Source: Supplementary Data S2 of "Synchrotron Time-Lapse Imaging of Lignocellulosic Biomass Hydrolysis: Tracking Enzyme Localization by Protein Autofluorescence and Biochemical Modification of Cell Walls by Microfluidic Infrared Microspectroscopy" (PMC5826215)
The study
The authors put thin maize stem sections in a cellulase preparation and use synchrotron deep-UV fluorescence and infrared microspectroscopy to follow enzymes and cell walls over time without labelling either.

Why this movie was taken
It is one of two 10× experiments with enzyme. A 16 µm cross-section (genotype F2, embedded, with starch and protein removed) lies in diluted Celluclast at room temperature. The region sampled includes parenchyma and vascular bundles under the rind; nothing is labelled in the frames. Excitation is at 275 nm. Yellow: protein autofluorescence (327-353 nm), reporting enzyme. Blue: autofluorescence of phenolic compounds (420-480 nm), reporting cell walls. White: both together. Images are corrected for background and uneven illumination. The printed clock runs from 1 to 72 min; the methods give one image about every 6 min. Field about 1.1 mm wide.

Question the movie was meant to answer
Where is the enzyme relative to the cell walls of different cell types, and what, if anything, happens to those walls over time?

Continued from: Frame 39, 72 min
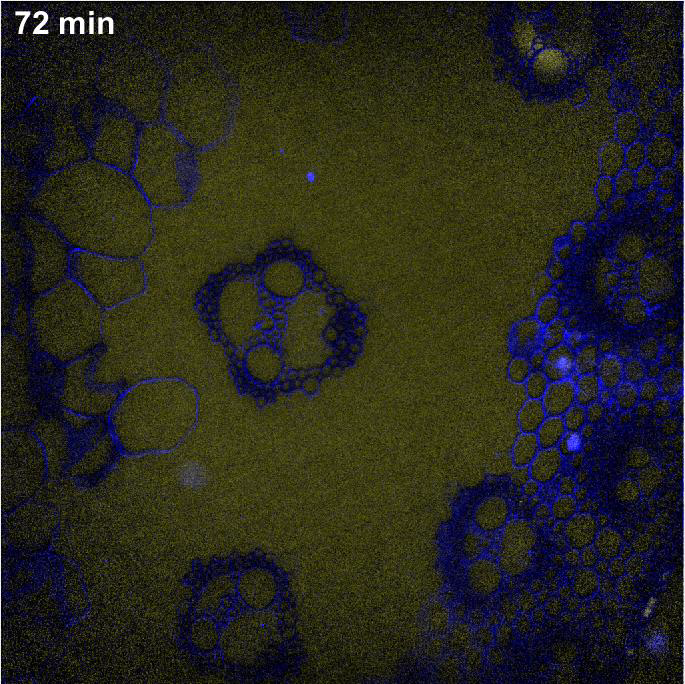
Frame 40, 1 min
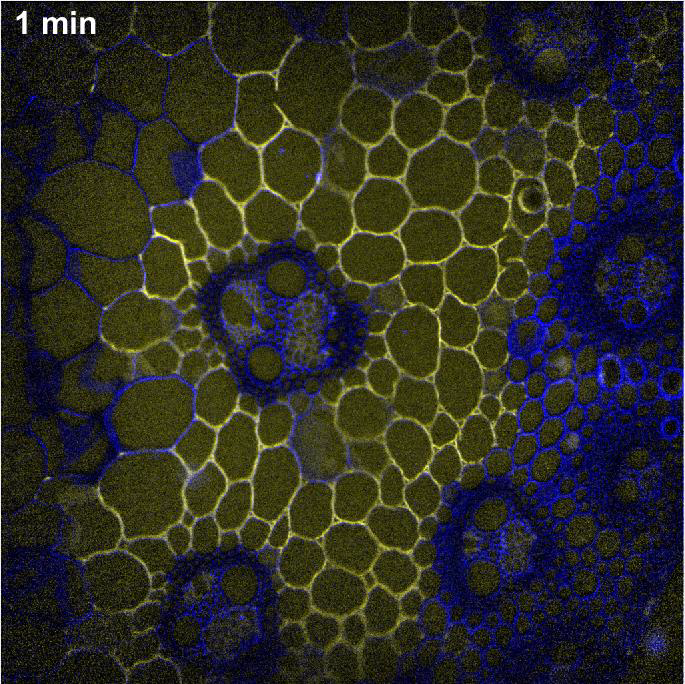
The section has not recovered: the recording has restarted, and the dead walls are shown again before digestion. The endpoint comparison shows where the cellulases stopped. Around the central bundle, even the small parenchyma cells touching the sclerenchyma are gone by 72 min, yet the sheath's outer edge has hardly retreated. The fibres therefore show no visible erosion, which suggests a sharp change in wall accessibility at this tissue boundary. Inside that same sheath, the phloem network present at 1 min is replaced by open space, so the sheath did not shield the weak tissue within it. Enzyme solution probably reached the phloem through the cut faces.

Protein signal in the cleared solution and the central bundle's xylem lumens differs by only a few percent from that in the lumens at 1 min. Enzyme released from the lost walls has thus probably dispersed through the solution rather than built up around the tissue. One large vessel of the upper bundle is an exception: its lumen is about half as bright again, perhaps because solution entered it late.

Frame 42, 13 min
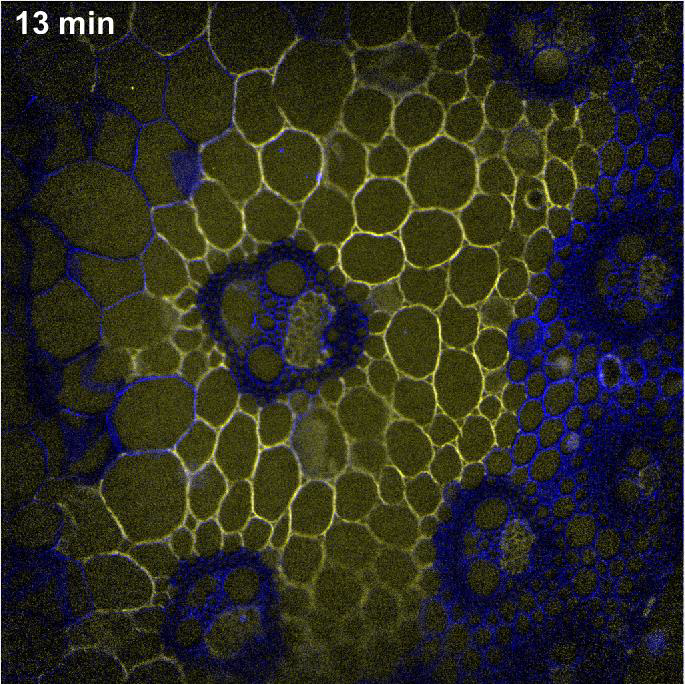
Inside the vascular bundles, the enzyme appears to clear tissue beside the protoxylem first while it is still loading the phloem. The pale, mixed protein and phenolic patches on the xylem side are already weakening at 7 min in the central and lower right-hand bundles and have largely faded by 13, as their phloem networks become richer in protein. Thin-walled xylem parenchyma probably gives way there, extending the loss noted around the central protoxylem. The lower bundle's phloem mesh also turns diffuse by 13 min, but the whole bundle softens and has shifted about 5 µm, so a small change of tilt or focus may contribute.

Near the rind, torn parenchyma walls beside the bubble-containing cell fade back and leave a wider opening. A torn wall on the upper pith side does the same: its gap widens from about 19 to 35 µm as both free ends shorten. Tears may expose cellulose at the cut ends, or simply release tension.

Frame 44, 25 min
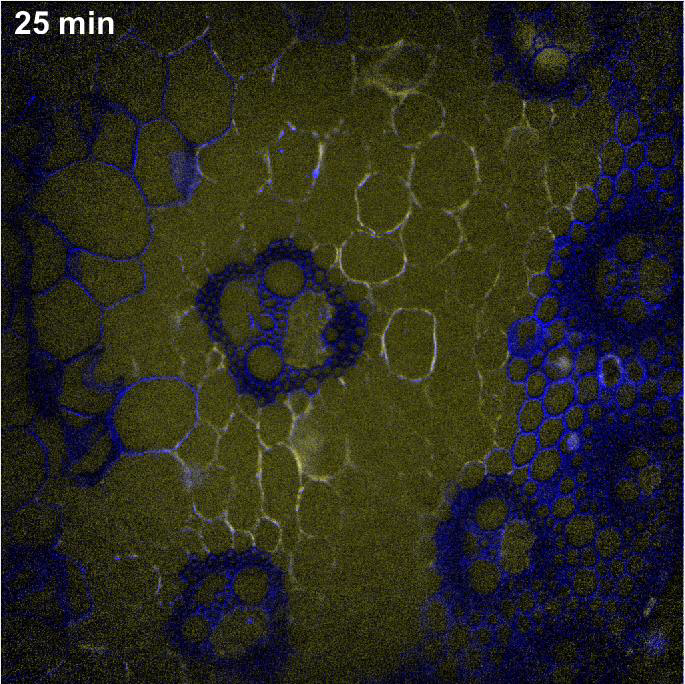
As the cellulases dissolve the parenchyma, the lower vascular bundle comes loose. It has shifted about 5 µm rindward by 13 min, 13 µm by 19 and 17-18 µm by 25, while the central and right-hand lower bundles barely move. Most walls on its rindward side are weak by 13 min and nearly gone by 19. Those on its pith side stay traceable at 13, then fade to arcs between 13 and 25. Losing its rindward support probably gave the bundle room to move, and weakening of the pith-side walls let it go, with residual stress or slow flow supplying the push. Walls still bridge it to the central bundle, which may limit the displacement.

In the central bundle, the phloem dissolves unevenly. Its interior mesh blurs by 19 min and becomes diffuse by 25, but a fine phenolic-rich mesh persists along its rind-facing edge. That position fits the older protophloem, whose walls may be more phenolic and less accessible, although a neighbouring sheath layer could contribute.

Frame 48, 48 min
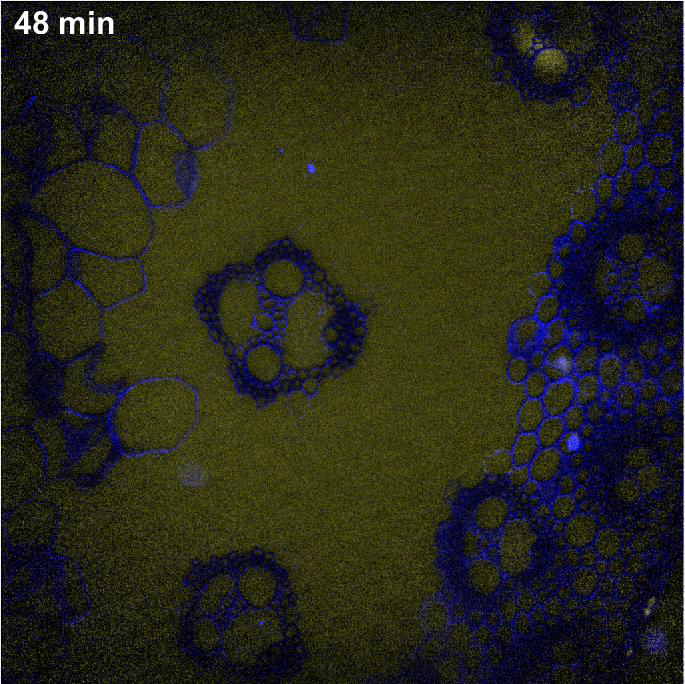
The cellulases cut the last bridges between the central and lower bundles, and the final remnants are short, phenolic-rich pieces. Those bridging walls are continuous at 25 min but broken into beads by 30. Above the lower bundle, one bead lasts through 42 min and is gone by 48; it may be a cell corner, where ferulate or lignin often concentrates in grass walls.

Beneath the central bundle, the surviving strand shortens from its free end toward the sheath: a long wall at 30 min, a pale stub at 36, only the attached cell at 42, then a ghost. Cut ends may dissolve or detach more readily, or walls near the sheath may be less accessible.

The lower bundle moves roughly 10-15 µm farther rindward as its bridges go. This supports tethering, but the small displacement suggests weak residual stress or flow. The central phloem's phenolic-rich edge mesh also fades, so it was delayed rather than fully resistant.

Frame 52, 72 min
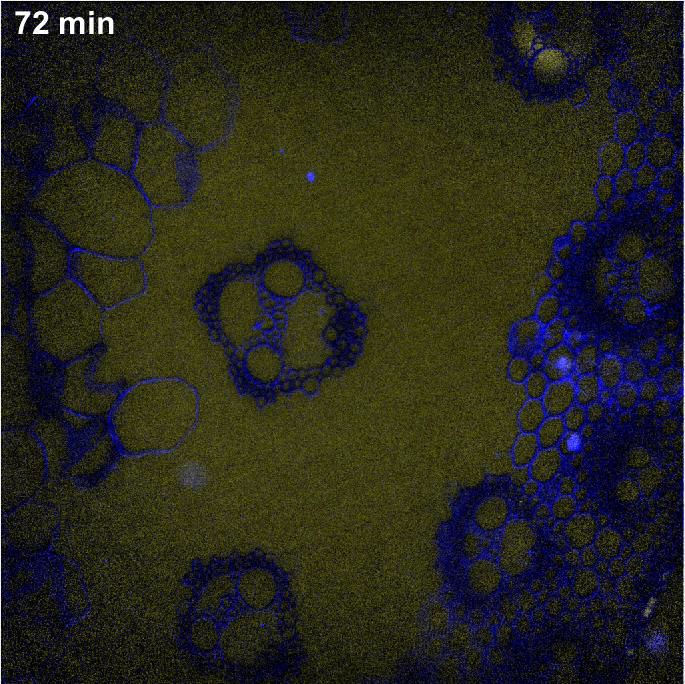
The isolated vascular bundles now stay where the lost parenchyma left them, while the cellulases trim only traces of wall. Although its last visible bridges are gone, the lower bundle stops its rindward movement and holds position through 72 min, as does the central one. If the enzyme solution were still pushing it, losing its tethers should have let it travel farther; its earlier shift more probably released residual stress in the section. Contact with the chamber or tissue outside the field could also hold it.

A large phenolic-rich speck creeps about 14 µm, mostly in the first 12 of these minutes, yet a smaller one nearby does not move. Neither is therefore a reliable gauge of flow.

Beneath the central bundle, the last cell ghost disappears, but the small cell bulging from the sheath stays sharp. Resistance therefore begins in the outermost sheath layer, probably where lignification limits cellulose access; attachment to the sheath delayed the neighbouring wall's loss without preventing it.

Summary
*Trichoderma* enzymes bind the parenchyma walls, which then disappear, probably because their cellulose is accessible and is cut; walls that are probably more lignified capture little visible enzyme and survive. At 1 min, protein signal already coats parenchyma walls between the bundles, while phenolic signal dominates sclerenchyma, rind-side tissue and many pith-side cells. Most parenchyma walls gain further protein by 7 min, as does phloem in two bundles; a few areas already fade. In the parenchyma rindward of the central bundle, nearly 90% of the wall network still stands out at 13 min, 60% at 19, about a quarter at 25 and under a tenth at 30, while phloem networks blur. Remnants turn phenolic-rich before vanishing, probably because enzyme leaves as its cellulose is consumed. By 42-48 min, enzyme-coated parenchyma is almost gone. The lower bundle, losing its tethers, starts moving by 13 min and ends about 28 µm rindward. Until 72 min only margins are trimmed: sheaths, xylem, inner rind-side cells and many pith-side outlines remain in protein-containing solution, their phloem largely emptied. The recording then replays, so all this is one experiment.

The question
Partly, though localization and wall fate are clear. Enzyme fills lumens and coats parenchyma walls at 1 min, then increases on most of them and in phloem by 7-13 min. Those walls fragment at 19-30 min and are absent at 72 min; sclerenchyma, xylem and many phenolic-rich walls persist. Comparing 1 with 72 min shows this best. Early binding largely predicts loss, with exceptions: some phenolic-outlined cells disappear, and some pith-side walls fade. Among the parenchyma walls, those richer in phenolics tend to last slightly longer, but initial protein brightness is a poor guide to how fast a wall goes. The movie cannot settle mechanism. It has no enzyme-free control, shows neither cellulose nor activity, and lignin could mask bound protein. Cellulolysis and lignin-limited access are therefore inferences, and resistance applies only to 72 min at room temperature.

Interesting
1. One ring-shaped pith-side cell survives nearly closed while walls joined to it are trimmed back to its outline. Resistance may reside in each cell's own wall layer. The survival is certain, the cause only moderately so. Raman or infrared mapping before digestion, then electron microscopy of the same cell, could test it.

2. Hazy, phenolic-outlined cells, clearest below the central bundle, gain protein signal until 13-19 min without losing phenolic signal over the clearest haze, then vanish. Enzyme may penetrate moderately phenolic end walls slowly before digesting them. The late gain is clear; that slow penetration causes it is a guess. Fluorescently labelled active and catalytically inactive cellulases, imaged in depth, would separate binding from loss.

3. The lower bundle moves as an intact unit while parenchyma dissolves, fastest from 13 to 30 min, then stops. Parenchyma may hold residual stress in the section. The movement is certain; stress is a guess, because flow or chamber contact could contribute. Cutting the tethers by laser without enzyme, and reversing flow, would test it.

